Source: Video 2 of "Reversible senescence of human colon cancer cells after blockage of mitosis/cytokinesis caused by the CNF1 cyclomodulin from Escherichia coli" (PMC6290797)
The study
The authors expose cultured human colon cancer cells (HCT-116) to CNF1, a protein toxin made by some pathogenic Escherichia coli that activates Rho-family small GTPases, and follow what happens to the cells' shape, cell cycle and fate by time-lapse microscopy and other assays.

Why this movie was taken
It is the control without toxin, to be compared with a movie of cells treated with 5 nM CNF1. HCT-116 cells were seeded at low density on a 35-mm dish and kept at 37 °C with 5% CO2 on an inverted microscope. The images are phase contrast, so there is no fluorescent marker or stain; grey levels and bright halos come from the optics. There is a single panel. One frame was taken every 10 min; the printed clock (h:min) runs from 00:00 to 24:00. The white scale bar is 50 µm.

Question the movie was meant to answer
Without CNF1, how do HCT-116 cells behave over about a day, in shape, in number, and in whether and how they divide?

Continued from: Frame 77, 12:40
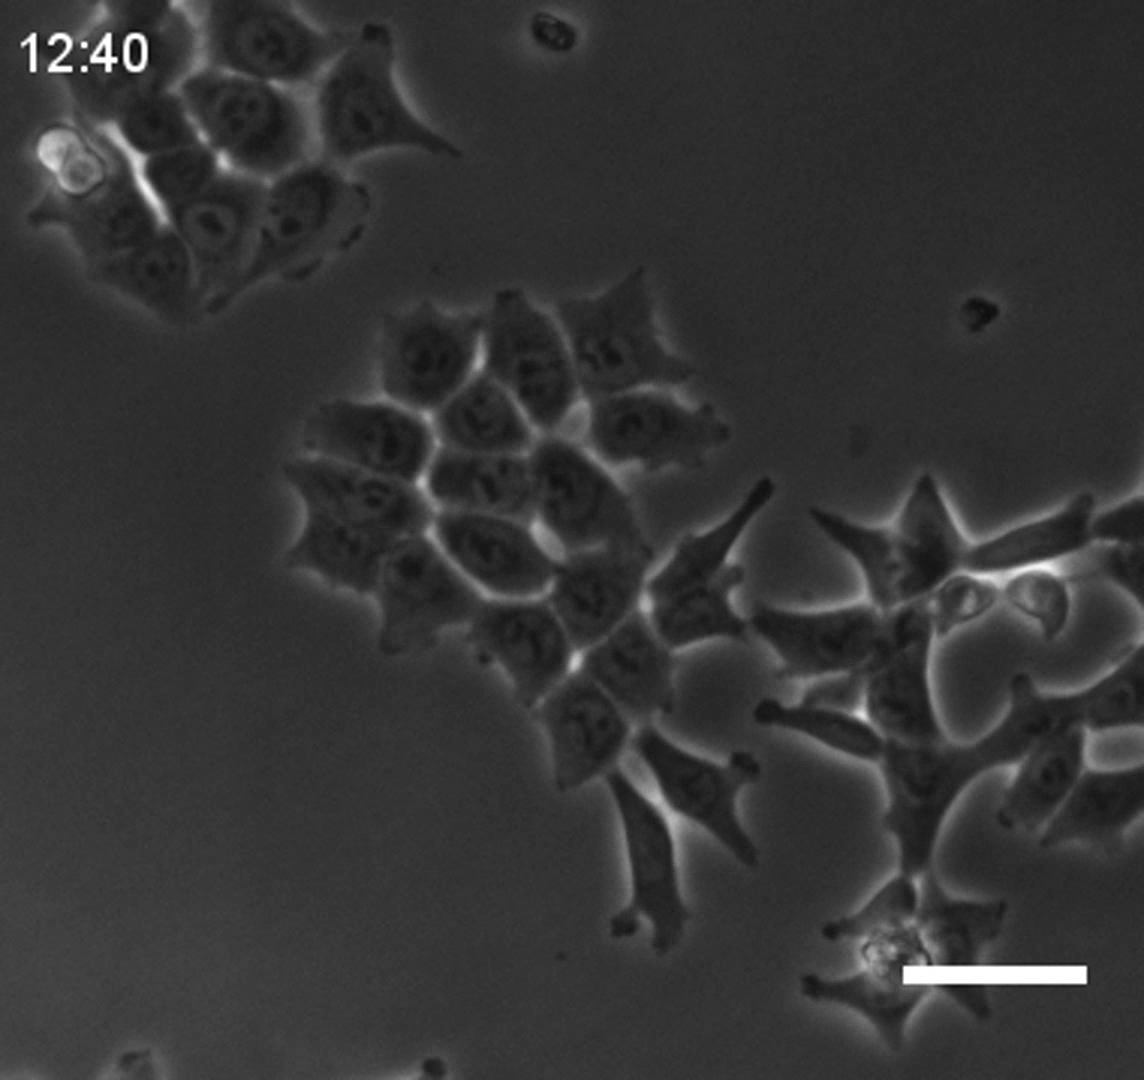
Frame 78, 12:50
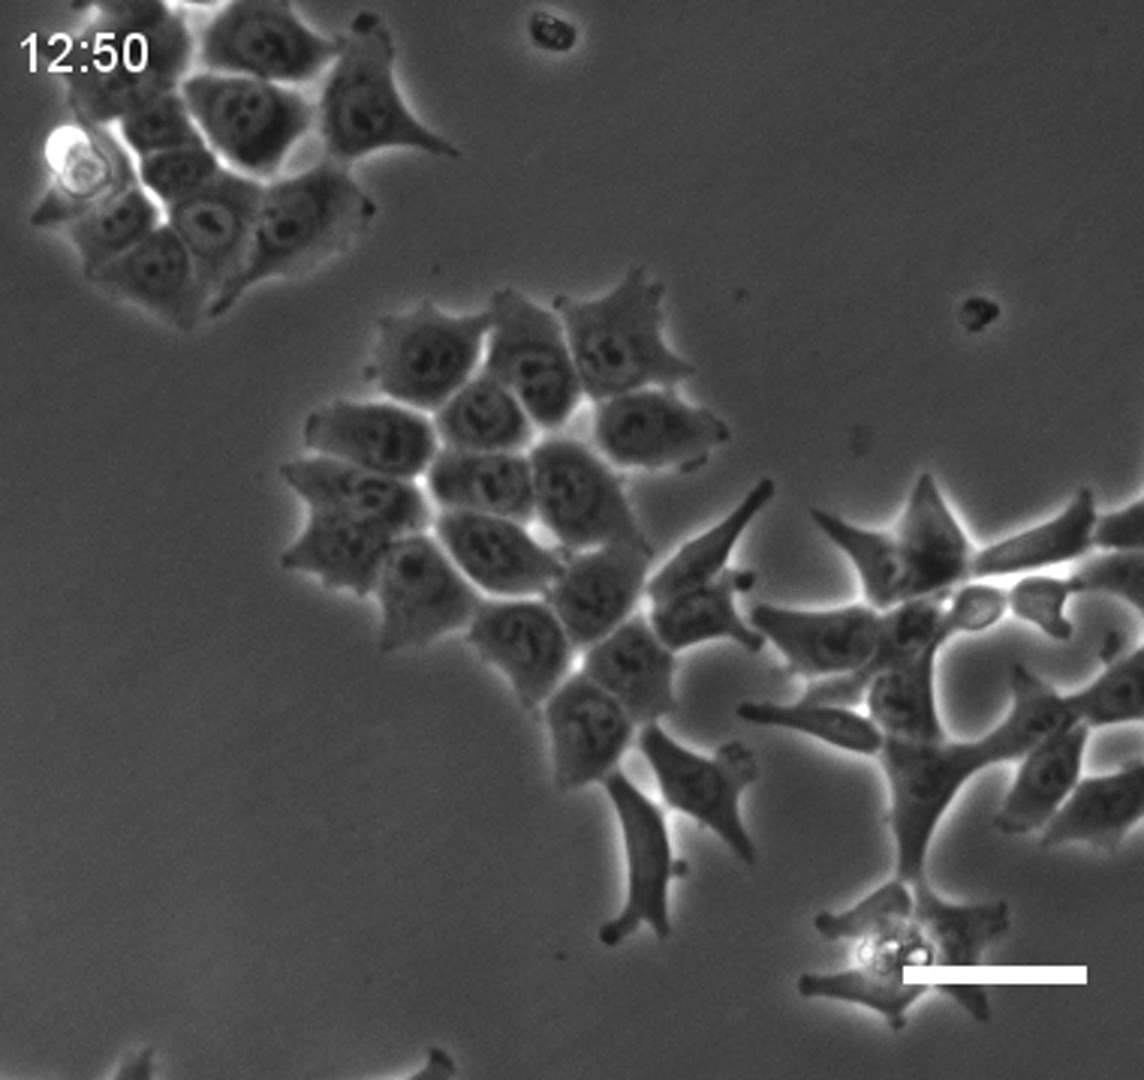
The newest HCT-116 daughters in the right-hand group move quickly from cytokinesis into re-spreading. Within 10 min both lose their rounded, refractile look, and the outer one puts out a blunt foot onto the free substrate while the two still touch at a narrow point. Cortical tension is probably falling as Rac-driven protrusion and new integrin adhesions take over. The doublet at the edge of the upper-left island remains bright and poorly spread, so daughters again differ in how fast they re-attach.

At the bottom of the chain, the granular, blebbing cell shows several separate, highly refractile beads rather than two smooth daughters. This strengthens the case for apoptosis with fragmentation, although the whole image brightens at this frame and exaggerates the change. Its flat neighbours stay attached, so any death appears confined to one cell.

The central cluster remains in interphase, its cells tightly apposed and their nucleoli distinct.

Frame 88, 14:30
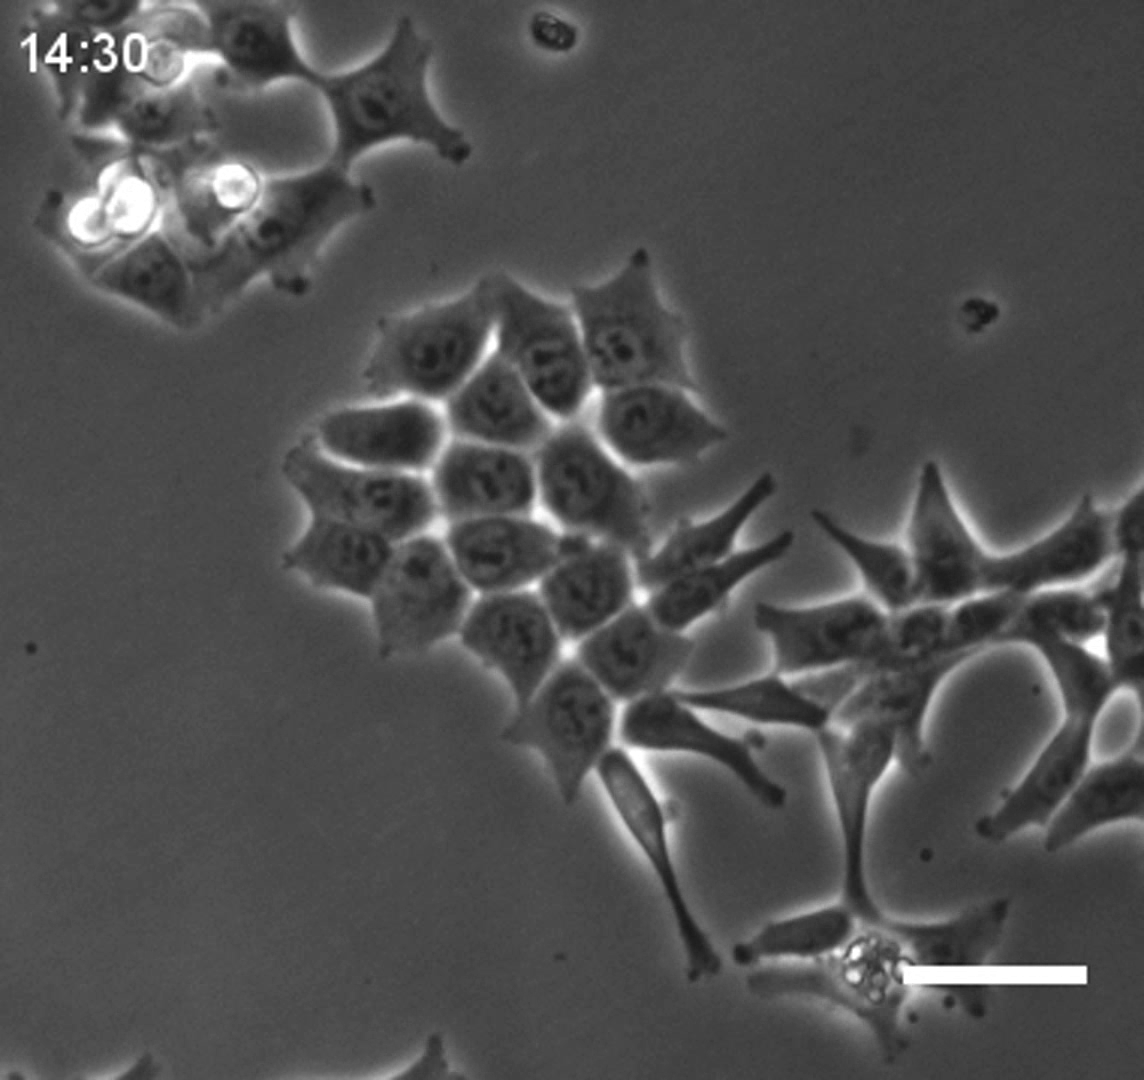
A branched HCT-116 cell in the right-hand group completes a division that reuses its mother's attachments. It is flat at 12:50, rounding by 13:10 and two bodies by 13:40, leaving a thin, beaded retraction fibre to the bottom cells. One daughter re-spreads along that track and reaches them again by 14:00. In other cells, integrin contacts kept through mitosis guide re-spreading, probably also here.

In the upper-left island, a flat cell contracts by 13:20 and becomes a bright pair by 13:40, opening a gap that its neighbours have not filled. The left-edge bodies stay round and appear more numerous by 14:10; an adjacent cell may have rounded too, but overlap prevents a count and death is not excluded.

The beaded bottom cell never re-spreads, further favouring apoptosis. The central cluster remains in interphase, although one left-edge cell has smoothed and thickened, possibly before mitosis. A spindle cell from the right-hand group reconnects with this cluster.

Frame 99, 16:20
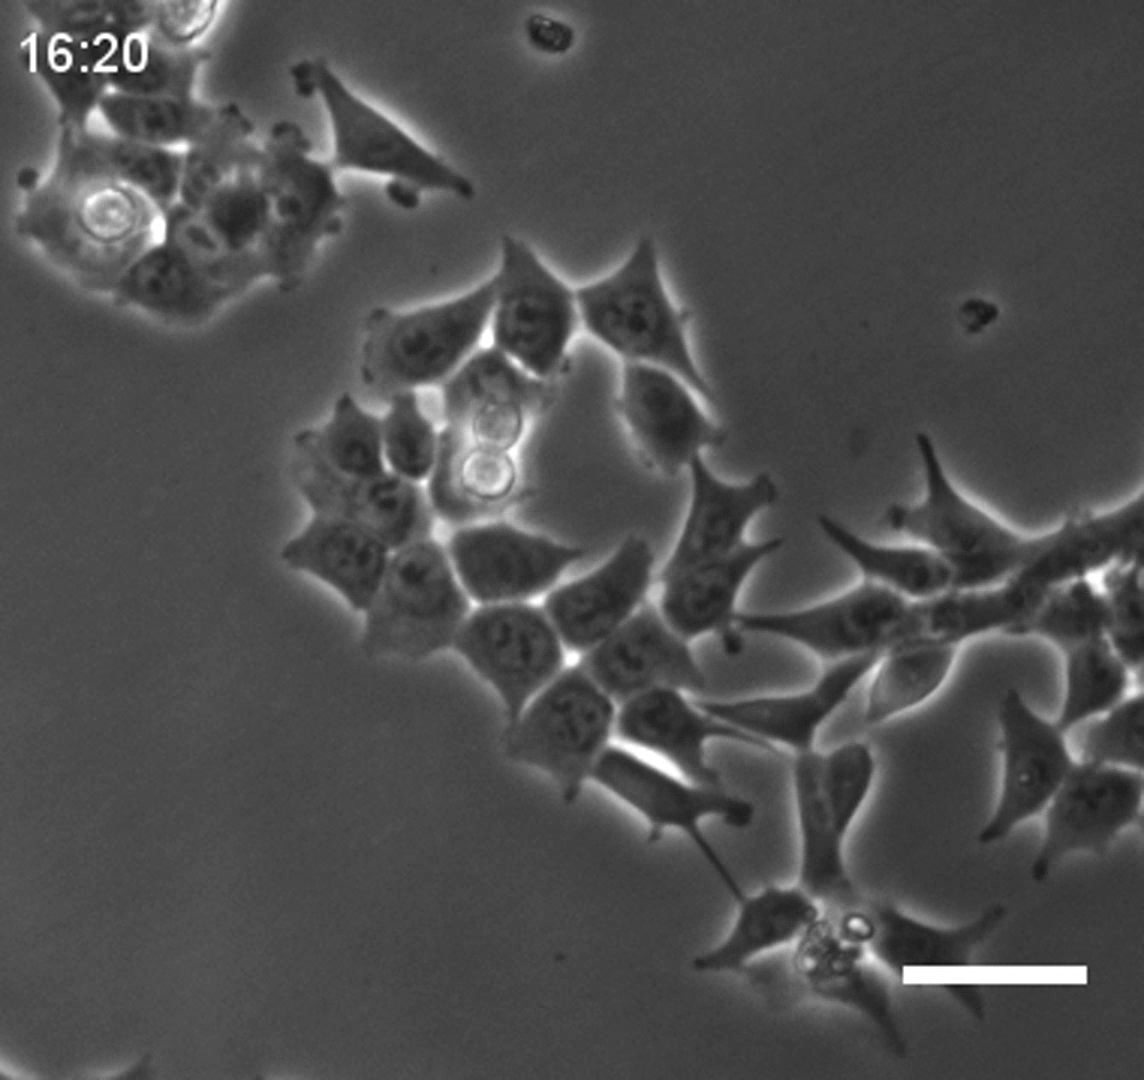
The central HCT-116 cluster leaves its long interphase as two cells divide in turn. The smooth left-edge cell, suspected before, is round by 14:50, cleaved by 15:10 and two small flat daughters by 15:40. A right-hand inner cell loses its nucleolar detail by 15:20, consistent with prophase, is round by 15:40 and two bodies by 16:00. Its daughters still sit rounded over their left-hand neighbours at 16:20.

The second cell rounds toward its left-hand neighbours and loses its right-hand contacts, opening a large gap. Bordering cells taper or change shape around it but do not close it, probably because junctional tension pulls outward while the daughters are not yet spread.

In the upper-left island, the bright pair flattens by 15:40, supporting division. The left-edge bodies dwindle to one round body over flat cytoplasm, so most have probably re-spread; that last body's fate is open. The triangular cell nearly detaches from this island.

The beaded bottom cell remains fragmented, consistent with apoptosis.

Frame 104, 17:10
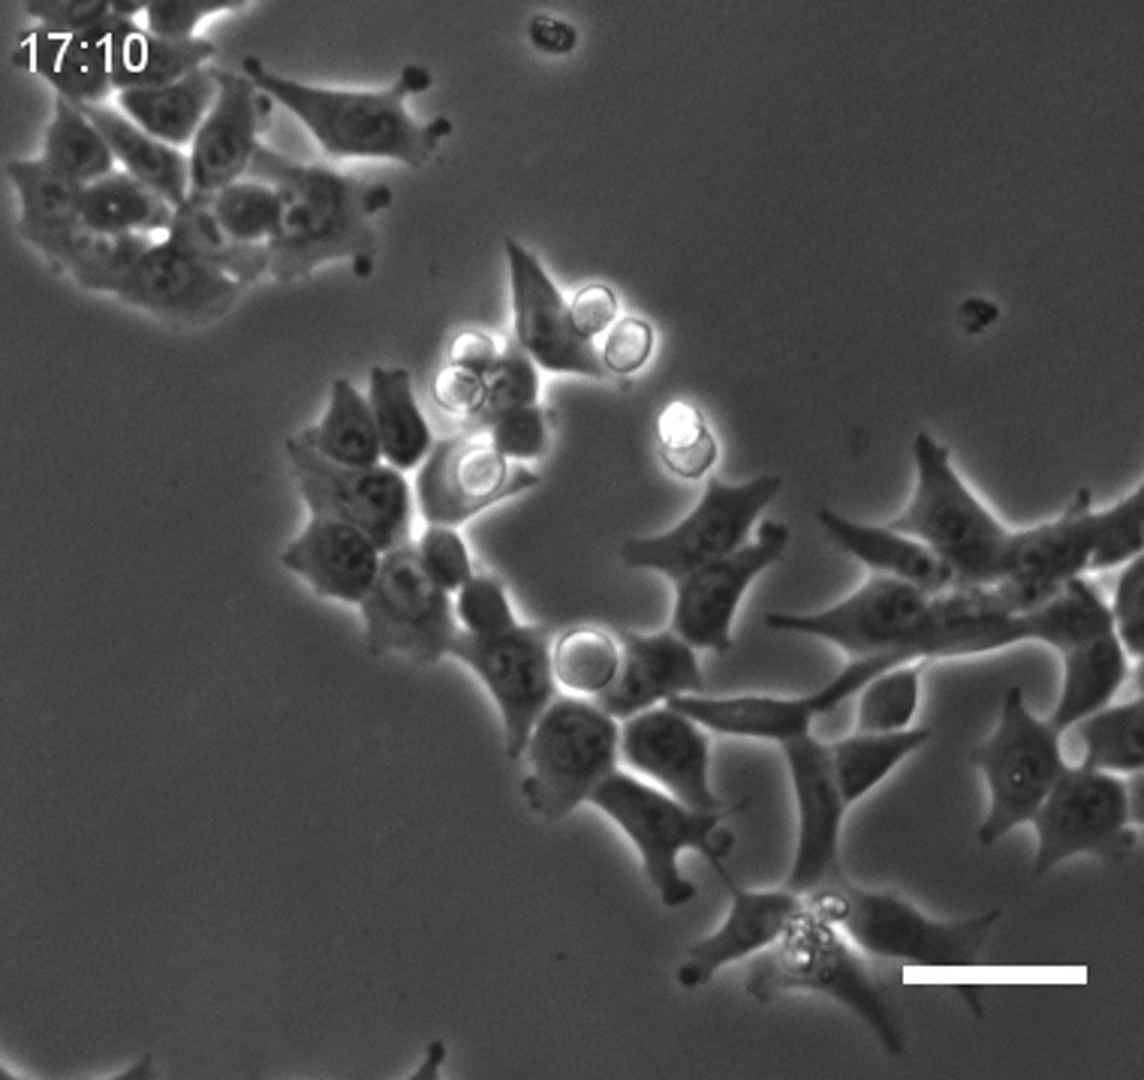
HCT-116 cells enter a second mitotic burst, now around the gap in the central cluster. A lower-left border cell rounds by 16:30 and has cleaved by 16:50; its small daughters are already flattening. Three upper and right border cells become spheres together by 16:50. By 17:10 two of these have cleaved; the third is a bright, unequal doublet, probably dividing, although blebbing or death is not excluded. A lower inner cell has just rounded, and a spindle-chain cell cleaves by 16:40. This clustering suggests siblings with similar cycle lengths, though chance or local signals could contribute.

Rounding withdraws spread cytoplasm and visible neighbour contacts, so the gap opens toward free substrate. Mitotic loss of adhesion, more than tissue damage, probably explains this.

Of the earlier pair, the upper daughter seems to flatten; the lower stays round over its neighbour. In the upper-left island the last round body flattens, favouring slow re-spreading, and the triangular cell contracts, then reaches back toward the island.

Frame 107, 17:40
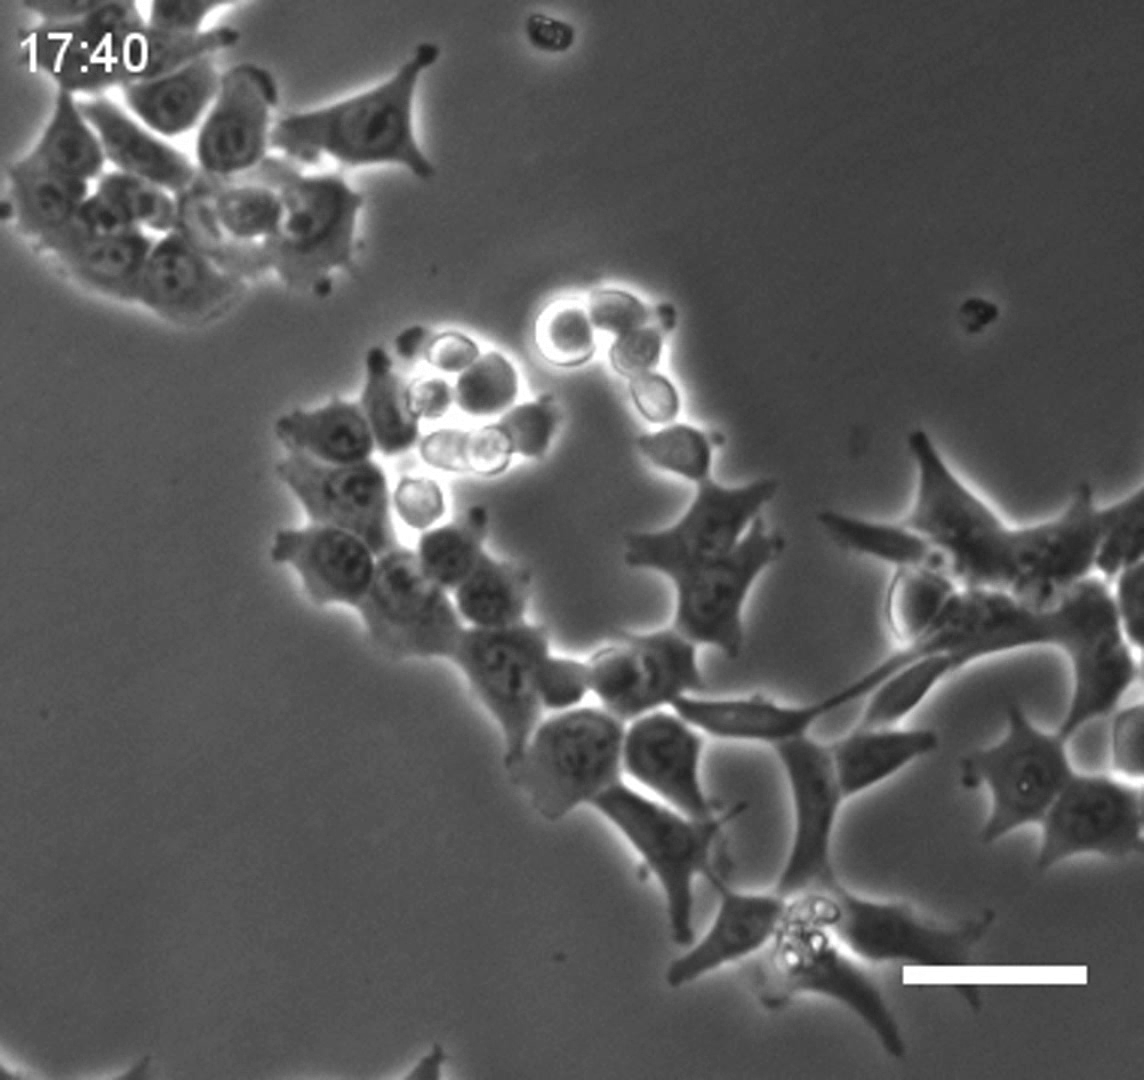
The second mitotic burst continues as HCT-116 daughters separate and new cells enter division. The rounded lower inner cell cleaves by 17:20, and its daughters have largely flattened beside or over neighbours by 17:40. The bright, unequal doublet resolves into two similar bodies, the lower tapering back onto the substrate against a flat neighbour, which supports division over death.

On the left of the gap, the flat cell beneath the late-spreading daughter itself rounds by 17:30 and is probably two bodies by 17:40, while that daughter remains round beside them. Carrying a rounded neighbour therefore does not stop a cell from dividing.

The upper triangular cell keeps its tapered tip at 17:20, shortens by 17:30 and is a sphere at 17:40, probably entering mitosis. A process-bearing cell in the right-hand group also withdraws and rounds. The gap persists because rounding offsets re-spreading, although the new daughters' small ruffled tips, probably Rac-driven, have begun regripping the dish.

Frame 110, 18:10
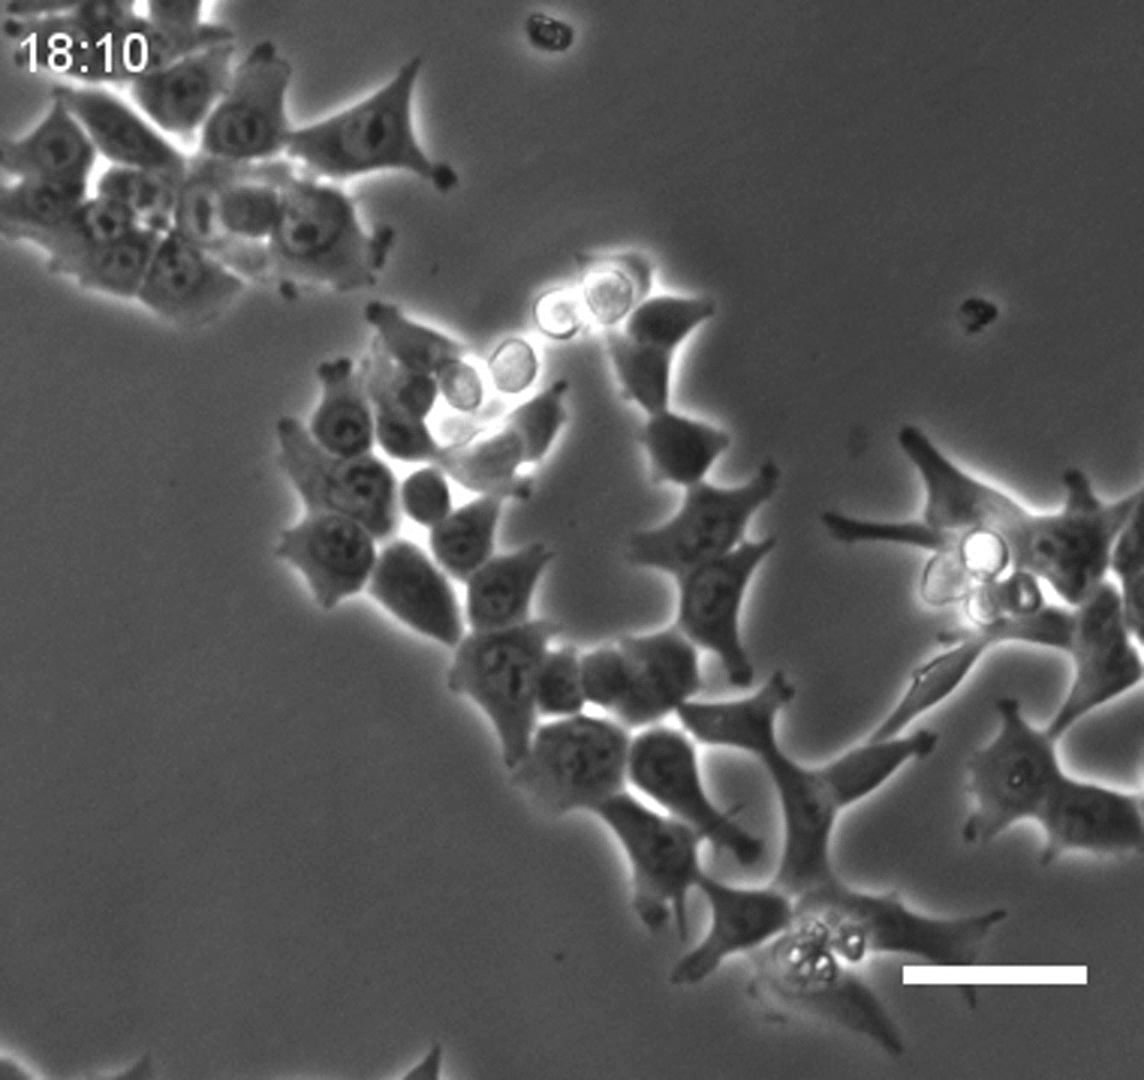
The second mitotic burst moves toward exit around much of the gap while it spreads into the right-hand group. The HCT-116 cell that rounded above the gap becomes two bright bodies by 18:00, confirming mitosis. Below it, the newer daughters darken, taper and extend small ruffled feet, probably as cortical tension falls and Rac-driven protrusion rebuilds adhesions. On the left of the gap, the late-spreading daughter loses its bright outline and several neighbours flatten, but another inner cell is a sphere by 17:50 and two bodies by 18:10, adding one more division.

In the right-hand group, the already rounded cell changes shape by 18:00. Beside it, another cell withdraws its long bridge to the lower spindle cell by 17:50 and rounds by 18:00. A cluster of about four bodies follows at 18:10, so both have probably divided, but overlap leaves the count uncertain.

A left-border cell narrows and loses its nucleolar detail, possibly before mitosis. The gap persists because the new daughters are still small, and the beaded cell has not recovered.

